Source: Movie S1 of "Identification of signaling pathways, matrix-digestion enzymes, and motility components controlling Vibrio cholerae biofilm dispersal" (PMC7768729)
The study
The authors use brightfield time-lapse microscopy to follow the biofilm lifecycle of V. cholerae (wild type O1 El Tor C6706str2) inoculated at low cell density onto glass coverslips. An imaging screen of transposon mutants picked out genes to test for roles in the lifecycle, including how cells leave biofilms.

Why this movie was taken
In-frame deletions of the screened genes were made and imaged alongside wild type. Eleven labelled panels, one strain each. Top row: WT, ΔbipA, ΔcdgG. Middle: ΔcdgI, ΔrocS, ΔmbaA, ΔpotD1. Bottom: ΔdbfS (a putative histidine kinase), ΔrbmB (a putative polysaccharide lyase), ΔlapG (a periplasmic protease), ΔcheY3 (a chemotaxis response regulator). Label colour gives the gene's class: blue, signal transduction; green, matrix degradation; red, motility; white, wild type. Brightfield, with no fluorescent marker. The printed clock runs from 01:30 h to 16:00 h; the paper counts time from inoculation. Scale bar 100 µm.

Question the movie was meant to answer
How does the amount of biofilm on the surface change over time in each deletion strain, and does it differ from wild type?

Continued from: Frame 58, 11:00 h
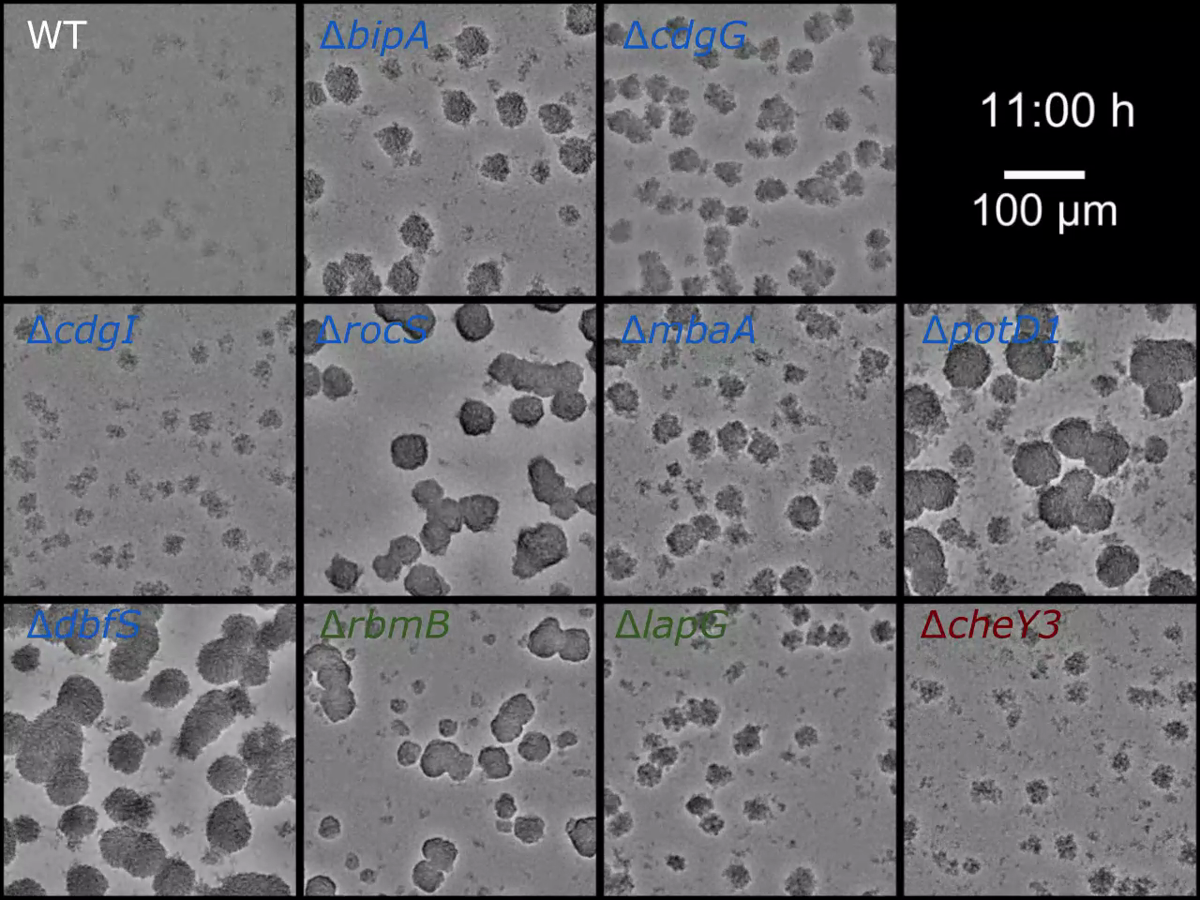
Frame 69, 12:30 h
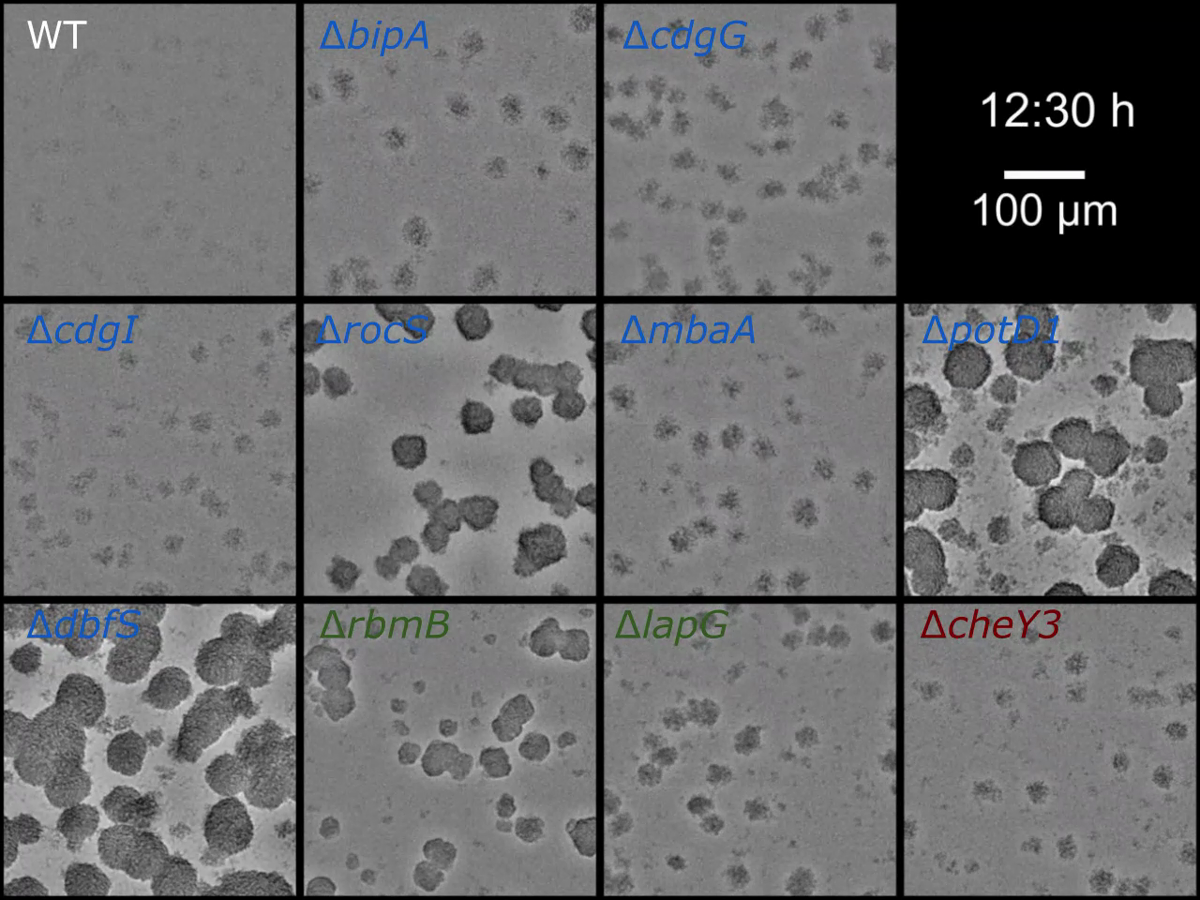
ΔbipA and ΔmbaA have now switched to net dispersal, later than WT but without being blocked. Their clusters fray and shrink from the margins, fastest around 11:30 to 12:00, leaving pale, fuzzy remnants with denser centres. Small clusters and free cells between them also fade, consistent with escape into the liquid. For ΔmbaA a mild delay has been measured in replicate work [PMC8079147]; ΔbipA had about a quarter of WT's founders, so lower density could account for part of its lateness. ΔcdgG and ΔcdgI keep thinning in place and WT is nearly bare, with no sign of regrowth.

ΔrbmB and ΔlapG pale while largely keeping their outlines, so they probably lose some cells or packing density while matrix or adhesins hold the rest. ΔcheY3 also thins strongly, but keeps discrete clusters well after WT has emptied. In other work CheY3 mutants disperse poorly because they cannot reorient while swimming, not because they cannot follow a gradient [PMC11627390].

ΔdbfS, ΔpotD1 and ΔrocS have stopped widening yet remain dense, with only slight fraying in ΔrocS. Since sparsely founded ΔbipA has dispersed, few founders alone poorly explains ΔpotD1's retention. Whether these three are blocked or merely late is still open.

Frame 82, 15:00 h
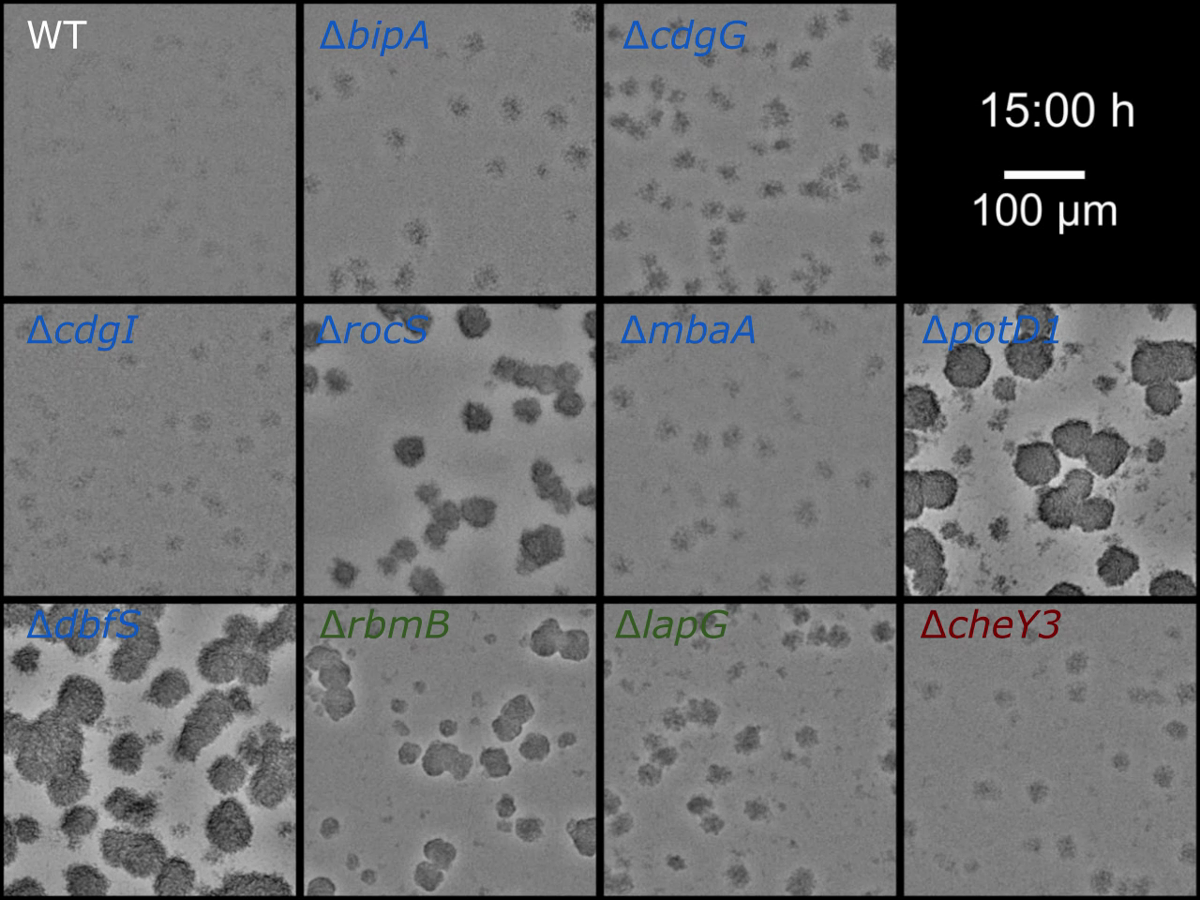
Dispersal is now slowing toward its end, separating strains that finish late from those that keep their biomass. ΔcdgI and ΔmbaA continue to fade in place toward WT's nearly bare glass, so both can release most of their cells. ΔcheY3 clusters also become much paler, which argues that motor switching helps escape but is not essential. ΔbipA loses a little more from its margins but keeps dense centres.

ΔcdgG barely changes: its release has stalled with about a third of its peak darkness left. ΔrbmB and ΔlapG also hold their outlines, consistent with matrix or adhesins trapping cells that did not leave earlier.

ΔrocS pales and frays, mostly by 13:30, losing about a quarter of the darkness it still had at 12:30, then changes little. ΔdbfS and ΔpotD1 recede only slightly at their edges, while free cells between ΔpotD1 clusters decline. Their large cores remain long after WT emptied, so a release defect is increasingly likely. In other work DbfS normally acts as a phosphatase on its partner DbfR, and without it DbfR stays phosphorylated and keeps matrix genes on [PMC12714742]; loss of PotD1 raises cyclic-di-GMP and matrix expression [PMC8079147]. Both would hold cells in a matrix-retaining state, though signalling is not visible here.

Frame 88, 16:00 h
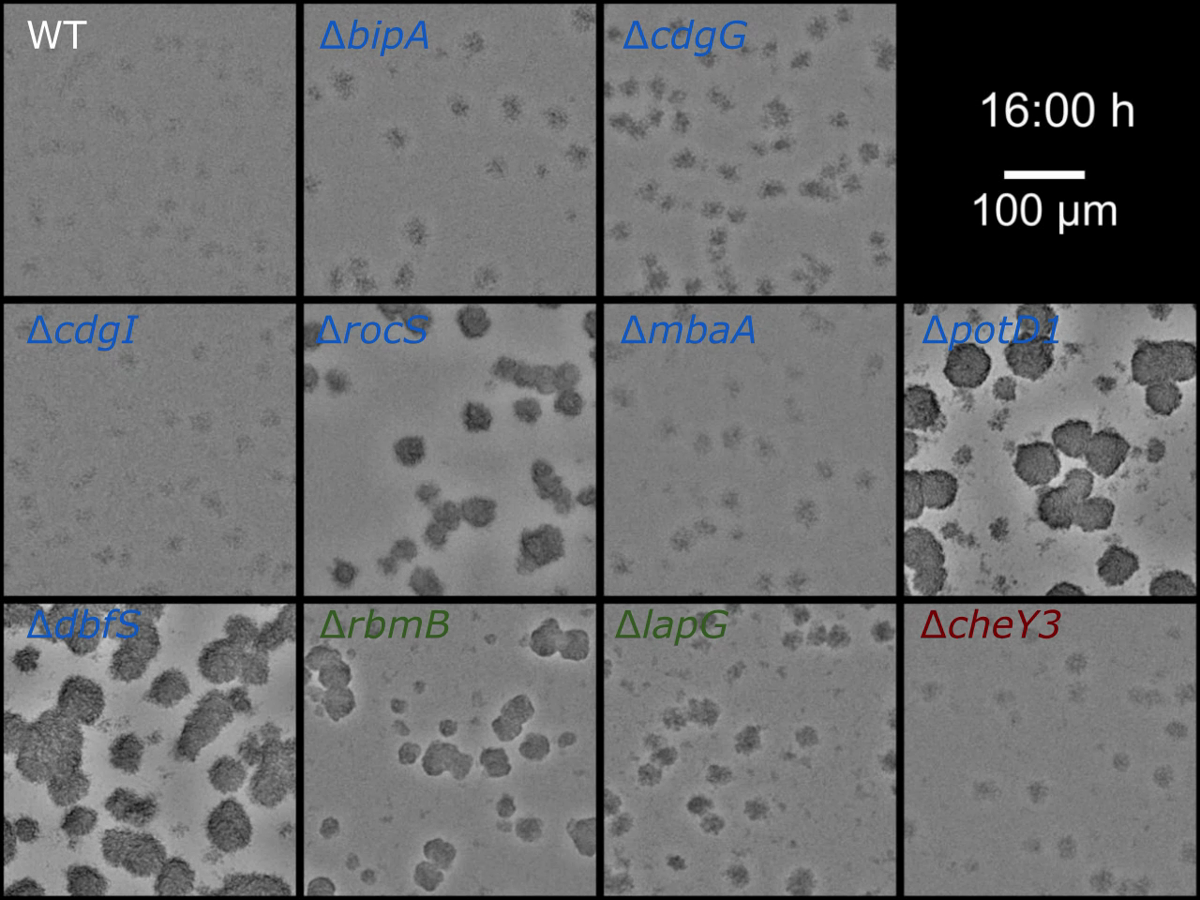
Dispersal has nearly run its course, and most strains now hold whatever biomass they did not release. ΔcheY3 remnants fade slightly more in place, and ΔmbaA and ΔcdgI perhaps a little, so a slow trickle of cells probably still escapes. WT stays almost bare, without regrowth, as expected if the surrounding medium no longer favours attached growth.

ΔdbfS, ΔpotD1 and ΔrocS keep large, dense clusters with nearly unchanged outlines, five hours after WT largely emptied. ΔrocS shows little further fraying, so its earlier paling was not the start of full release. Continued growth can no longer explain this retention; failed or strongly delayed release fits better.

The other residues differ in amount. ΔrbmB and ΔlapG clusters keep more than half of their peak darkness, probably because uncut matrix or uncleaved adhesins trap cells. ΔcdgG keeps about a third. ΔbipA keeps only about a fifth, in shrunken but dense centres, which is close to what ΔmbaA and ΔcheY3 retain, so its release was late and incomplete rather than poor. Slower signalling could account for ΔcdgG and ΔbipA, but brightfield cannot separate living, retained cells from dead ones.

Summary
Attached *V. cholerae* cells divide, keep their daughters, build a biofilm, then release cells. At 01:30 all strains had scattered founders. By 05:30 these had become dense microcolonies, mainly by local growth, probably within secreted matrix, with single cells attaching between them. WT and ΔcdgI slowed from about 06:30, peaked around 08:00 among a carpet of single cells, and shrank from about 08:30. WT lost most of its biomass between 09:30 and 10:30 and was nearly empty by 11:00, its clusters fading in place as expected if cells escape individually. Nutrient limitation, quorum sensing and falling cyclic-di-GMP are the likely triggers, but none is visible here.

The mutants departed from this course at different steps. ΔcdgG began clear release after about 10:30, then stalled. ΔbipA and ΔmbaA followed after about 11:00, fastest from 11:30 to 12:00. ΔrocS, ΔpotD1 and ΔdbfS grew far larger clusters and kept dense ones to 16:00, although ΔrocS paled between 12:00 and 13:30. ΔrbmB and ΔlapG paled but held their outlines, fitting trapping by uncut matrix or adhesins. ΔcheY3 dispersed slowly. No strain regrew.

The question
Surface biofilm rises and then falls in WT, peaking around 08:00 and nearly gone by 11:00, which agrees with the 8 to 9 h peak in replicate measurements [PMC8079147]. All the deletions differ from it, to different degrees. ΔcdgI is closest: it peaks similarly but clears more slowly. ΔmbaA, ΔcheY3 and ΔbipA finish late, keeping roughly a fifth of their peak darkness at 16:00. ΔcdgG keeps about a third, and ΔlapG and ΔrbmB more than half. ΔrocS, ΔpotD1 and ΔdbfS build clusters with about twice WT's radius. ΔpotD1 and ΔdbfS retain nearly everything and ΔrocS more than half, with ΔdbfS covering the most glass. The 09:30, 12:30 and 16:00 frames show this best. The movie answers clearly for large differences but only partly for ΔcdgI, ΔbipA and modest delays, because it has one field per strain, uneven founder numbers, and darkness that is only a rough guide to biomass.

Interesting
First, ΔdbfS founders were already elongated at 01:30 and grew as thin, bent threads by 03:30, before forming large clusters over nearly clean glass. DbfS may affect cell length, separation or early adhesion as well as release. In other work its loss raises VPS and peptidoglycan-synthesis genes and leaves many cells non-motile [PMC12714742], which could fit. I am fairly sure of the form but not its cause. Membrane staining at high magnification, with complementation, would separate filaments from chains.

Second, retained clusters differ in kind. ΔbipA frays at its margins and shrinks to a denser centre, whereas ΔrbmB pales with smooth, nearly fixed outlines. Release may be limited by cell state in one and by matrix in the other. My confidence is moderate. Fluorescent cells with matrix and viability stains, plus added matrix-cutting enzyme, would test this and show whether retained cells are alive.

Third, faint remnants persist where WT clusters stood. They could be empty matrix, dead cells or non-dispersing cells; single-cell imaging found that about a quarter of WT cells stay, mostly in the core [PMC11627390]. The marks are visible, but their identity is unknown here. Staining for VPS, Bap1 and DNA, followed by fresh medium, would show which, and whether survivors can regrow.

